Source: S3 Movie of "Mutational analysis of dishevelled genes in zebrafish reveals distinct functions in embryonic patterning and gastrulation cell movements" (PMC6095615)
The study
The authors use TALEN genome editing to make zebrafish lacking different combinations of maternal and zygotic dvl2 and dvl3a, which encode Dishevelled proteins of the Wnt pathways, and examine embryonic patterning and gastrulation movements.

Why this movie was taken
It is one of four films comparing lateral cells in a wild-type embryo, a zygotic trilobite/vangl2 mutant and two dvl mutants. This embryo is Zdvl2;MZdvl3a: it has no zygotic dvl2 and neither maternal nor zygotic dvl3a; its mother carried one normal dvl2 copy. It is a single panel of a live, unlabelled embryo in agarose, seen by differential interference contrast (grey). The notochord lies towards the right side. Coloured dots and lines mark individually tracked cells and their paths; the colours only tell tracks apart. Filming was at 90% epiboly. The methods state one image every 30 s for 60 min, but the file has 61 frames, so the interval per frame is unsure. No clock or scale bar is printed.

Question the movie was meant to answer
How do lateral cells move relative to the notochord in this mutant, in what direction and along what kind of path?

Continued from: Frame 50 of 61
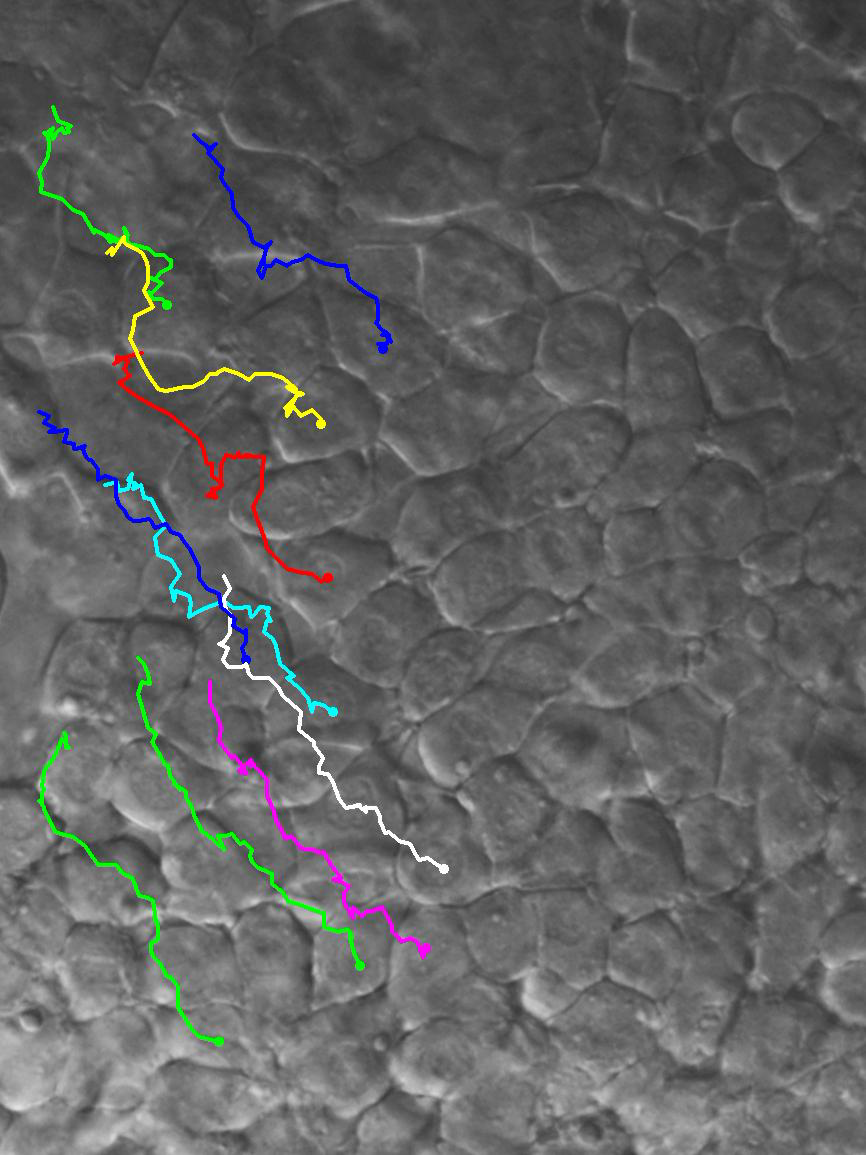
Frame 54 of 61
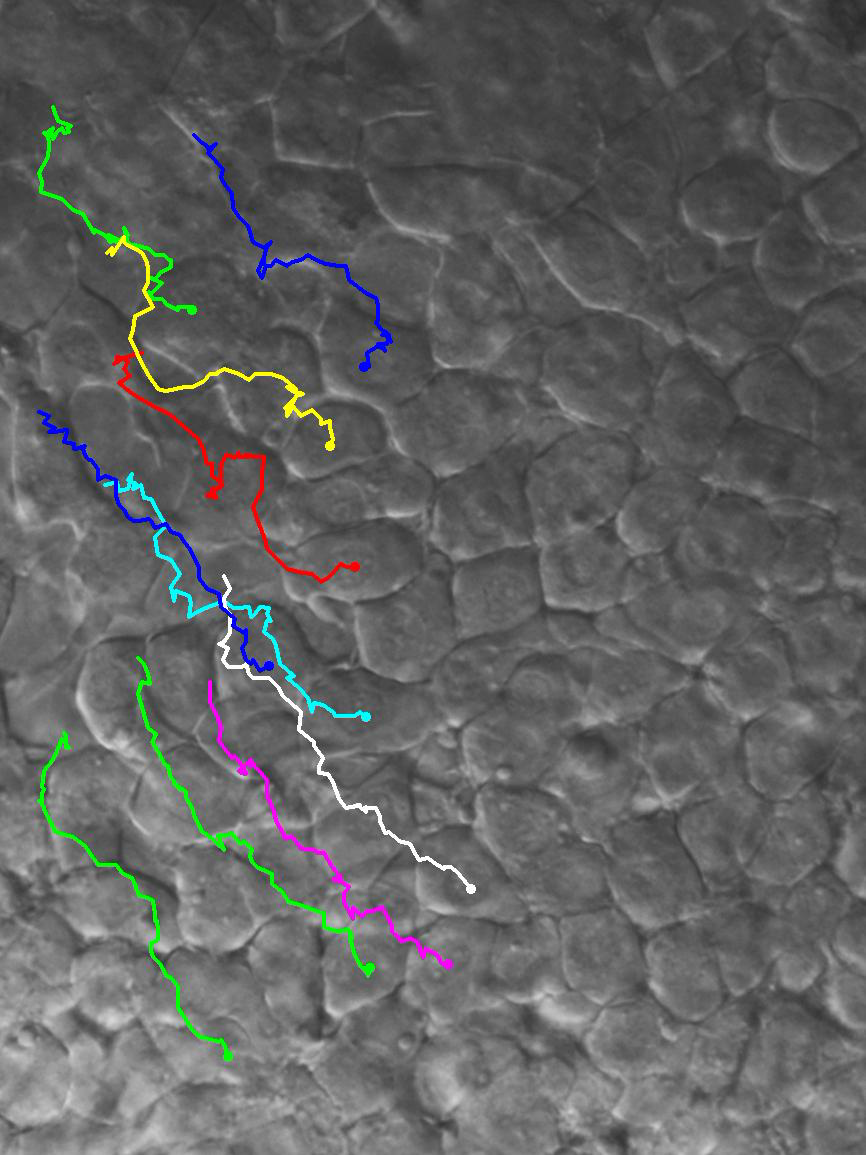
The medial bias is now strong across the middle of the group, with nine of the ten tracked cells gaining ground toward the notochord. The mid-group cell that earlier ran along the axis and its two neighbours below travel almost straight medially, while the two most medial lower cells follow oblique medial courses. The uppermost cell turns sharply medially after its zigzags.

The upper medial cell is the exception: it slides along the axis and gains no medial ground, its marker slipping laterally while its body retreats little if at all. Untracked cells much nearer the notochord shift medially by roughly half to two thirds as much as the fastest tracked cells, so drift or shared flow could explain much of the common gain. The upper medial cell falls behind that shift, which probably reflects its own misdirected motility or local pushing.

The mid-group cell and the medial lower cell look wider mediolaterally, but focus has changed. Residual Dishevelled may permit this coordinated bout without keeping every cell on course.

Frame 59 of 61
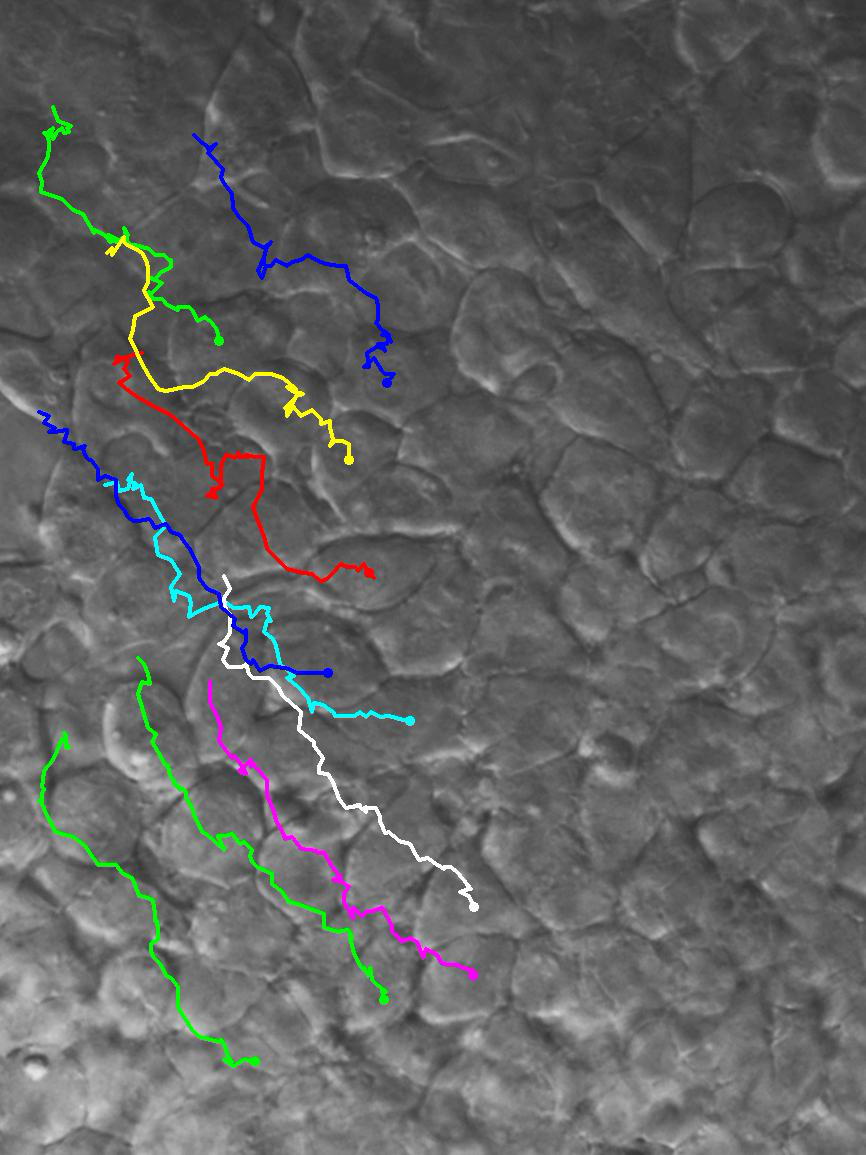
The middle of the group now holds its medial course best, while the lower cells split up again. The two neighbours just below the cell with the long mediolateral outline advance almost straight toward the notochord. The more lateral of them makes the largest gain, its body moving with its marker and outpacing untracked landmarks nearer the notochord by up to about threefold, so shared drift cannot explain it and its own directed motility is likely. The other's marker is also fast, but its body runs only modestly ahead of the shared movement.

The long-outlined mid-group cell itself slows and ends jittering, with a gain close to drift. The upper medial cell regains a medial course in a zigzag. The lower medial cell nearly stops converging and slips along the axis, and the middle lower cell also turns mainly axial, whereas their most lateral neighbour turns sharply medial.

The mid-group cell keeps its mediolaterally oval outline, making the widening seen earlier more credible, but this shape is not shared across the field. Residual Dishevelled, perhaps with other paralogues, probably supports medial runs that individual cells sustain unevenly.

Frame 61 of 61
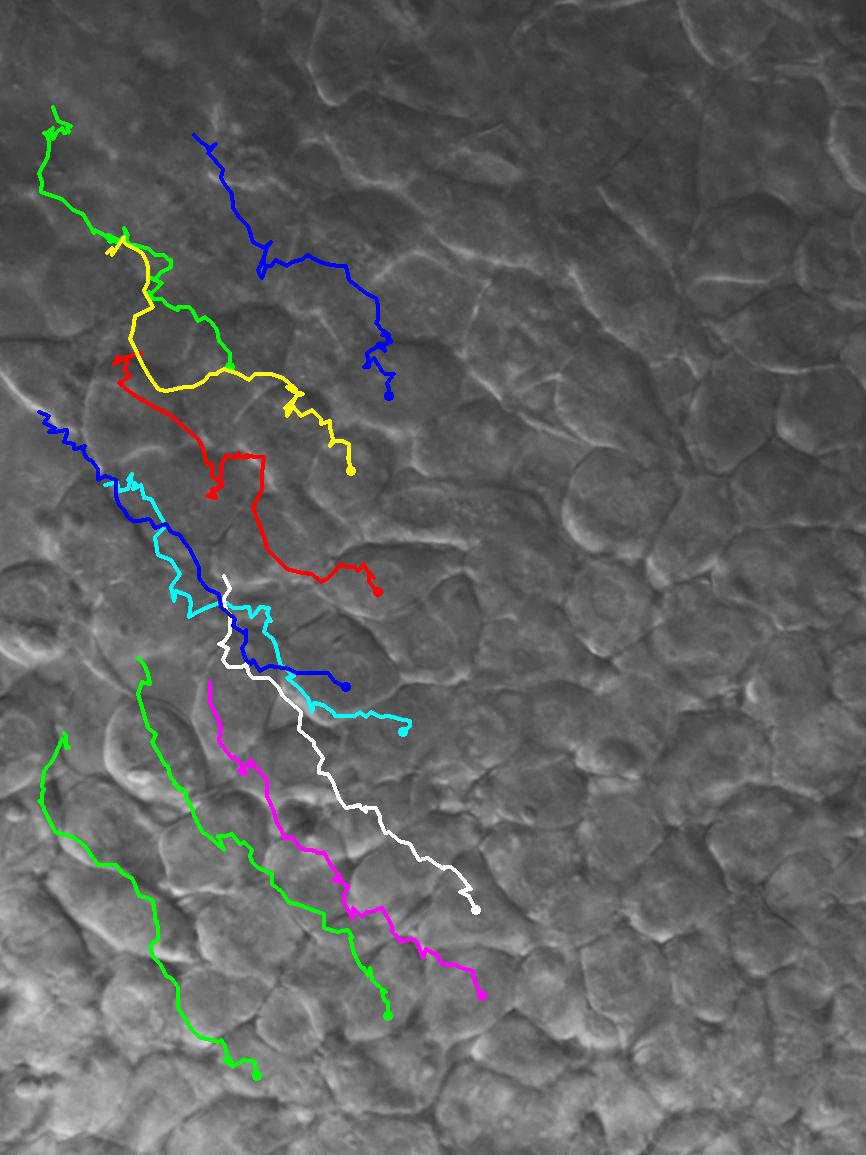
The film ends with the tracked cells mostly carried together along the axis. All ten shift this way, and an untracked cell beside the lower group moves almost identically, so shared flow or drift explains much of the step. Only the more lateral of the two leading mid-group cells clearly keeps a medial course. The other turns axially and edges laterally, though that last step is small enough to be tracking error.

Over the whole film, all ten cells end closer to the notochord, by roughly two to three cell diameters, but on oblique, broken paths about 50 degrees off the mediolateral axis. Six travel farther along the axis than toward the midline, and medial gain varies almost twofold. Untracked tissue nearer the notochord moves medially almost as far as the tracked cells do on average, so most of this gain is shared; only two mid-group cells clearly close on the tissue ahead of them, by nearly one cell diameter. That shared movement may itself be convergence of the whole lateral sheet, or embryo drift; no fixed landmark separates them. Convergence is therefore probably not abolished, but it is loosely directed. Residual maternal Dvl2 or other Dvl paralogues may permit medial bouts without stabilising polarity. A few cells look wider mediolaterally, but no field-wide alignment appears.

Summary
Lateral gastrula cells normally converge on the notochord, with Dishevelled relaying Wnt/PCP signals that bias protrusion and migration. Here, residual maternal Dvl2 and other paralogues probably support partial guidance. At frame 1 the cells are mostly rounded or polygonal, without a common long axis. By frame 16 they have moved mainly along the notochord axis, with stalls and turns, while two untracked cells divide along the axis (frames 11 and 13) and a third probably divides across it (frame 15). A shared medial bias strengthens by frames 19–29, then turns patchy: the lower cells go axial at frame 32, and the upper cells stall around frames 40–46. A strong medial bout follows in the middle of the group (frames 50–59), before most cells slip along the axis at frame 61. The film lasts about 30 min at 30 s per frame, or 60 min if the stated duration is right. All ten cells gain ground medially, but untracked tissue nearer the notochord moves almost as far, so tissue flow or drift carries most of the gain. No field-wide mediolateral alignment appears.

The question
The cells move obliquely, about 50 degrees off the mediolateral axis, on broken paths. All ten end closer to the notochord, by roughly two to three cell diameters, while running about as far or farther along the axis (compare frames 1 and 61); net displacement is about two thirds of path length. Headings change repeatedly, but some marker reversals, notably in one mid-group cell at frames 25–40, are largely shifts within a cell whose body keeps edging medially. In the paper's wild-type film the cells travel more than twice as far medially, only about 11 degrees off that axis, with net displacement about four fifths of path length. In the vangl2 film they gain less medially than here, about 58 degrees off and no straighter. This embryo therefore falls between the two, closer to vangl2 in heading. In the MZdvl2;MZdvl3a film paths are more tortuous still, at about half. These are single embryos, compared as if scale and frame interval match; drift is uncorrected, so absolute speed and the cells' own contribution remain open.

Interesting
1. The tracked group lengthens along the axis by roughly a seventh and, instead of narrowing, widens mediolaterally by about a third. Most lengthening comes from a widening gap between the middle and lower cells: the lower four slip along the axis by more than a cell diameter relative to tissue nearer the notochord, the upper six by much less. Differential tissue flow could separate them without intercalation. Confidence is moderate for the separation, low for its cause, with only ten cells tracked. Dense membrane-labelled tracking could map strain and neighbour exchange.

2. Medial headings come in bouts shared by nearby cells, and the active region shifts. Local contacts, matrix or flow might coordinate cells while polarity is unstable. Confidence is moderate that bouts occur, low on mechanism. Drift-corrected tracking with a protrusion reporter, and mutant cells transplanted into wild-type hosts, would test this.

3. Two cells divide roughly along the axis (frames 11 and 13), while a third rounds, lengthens across the axis and probably divides that way (frames 13–15). Division orientation might be loosened, since Wnt/PCP signalling helps orient divisions in the dorsal epiblast (PMC7335183), though these cells are probably mesoderm. Confidence is low with three divisions. Labelled spindles scored in many mutant and wild-type embryos would decide.

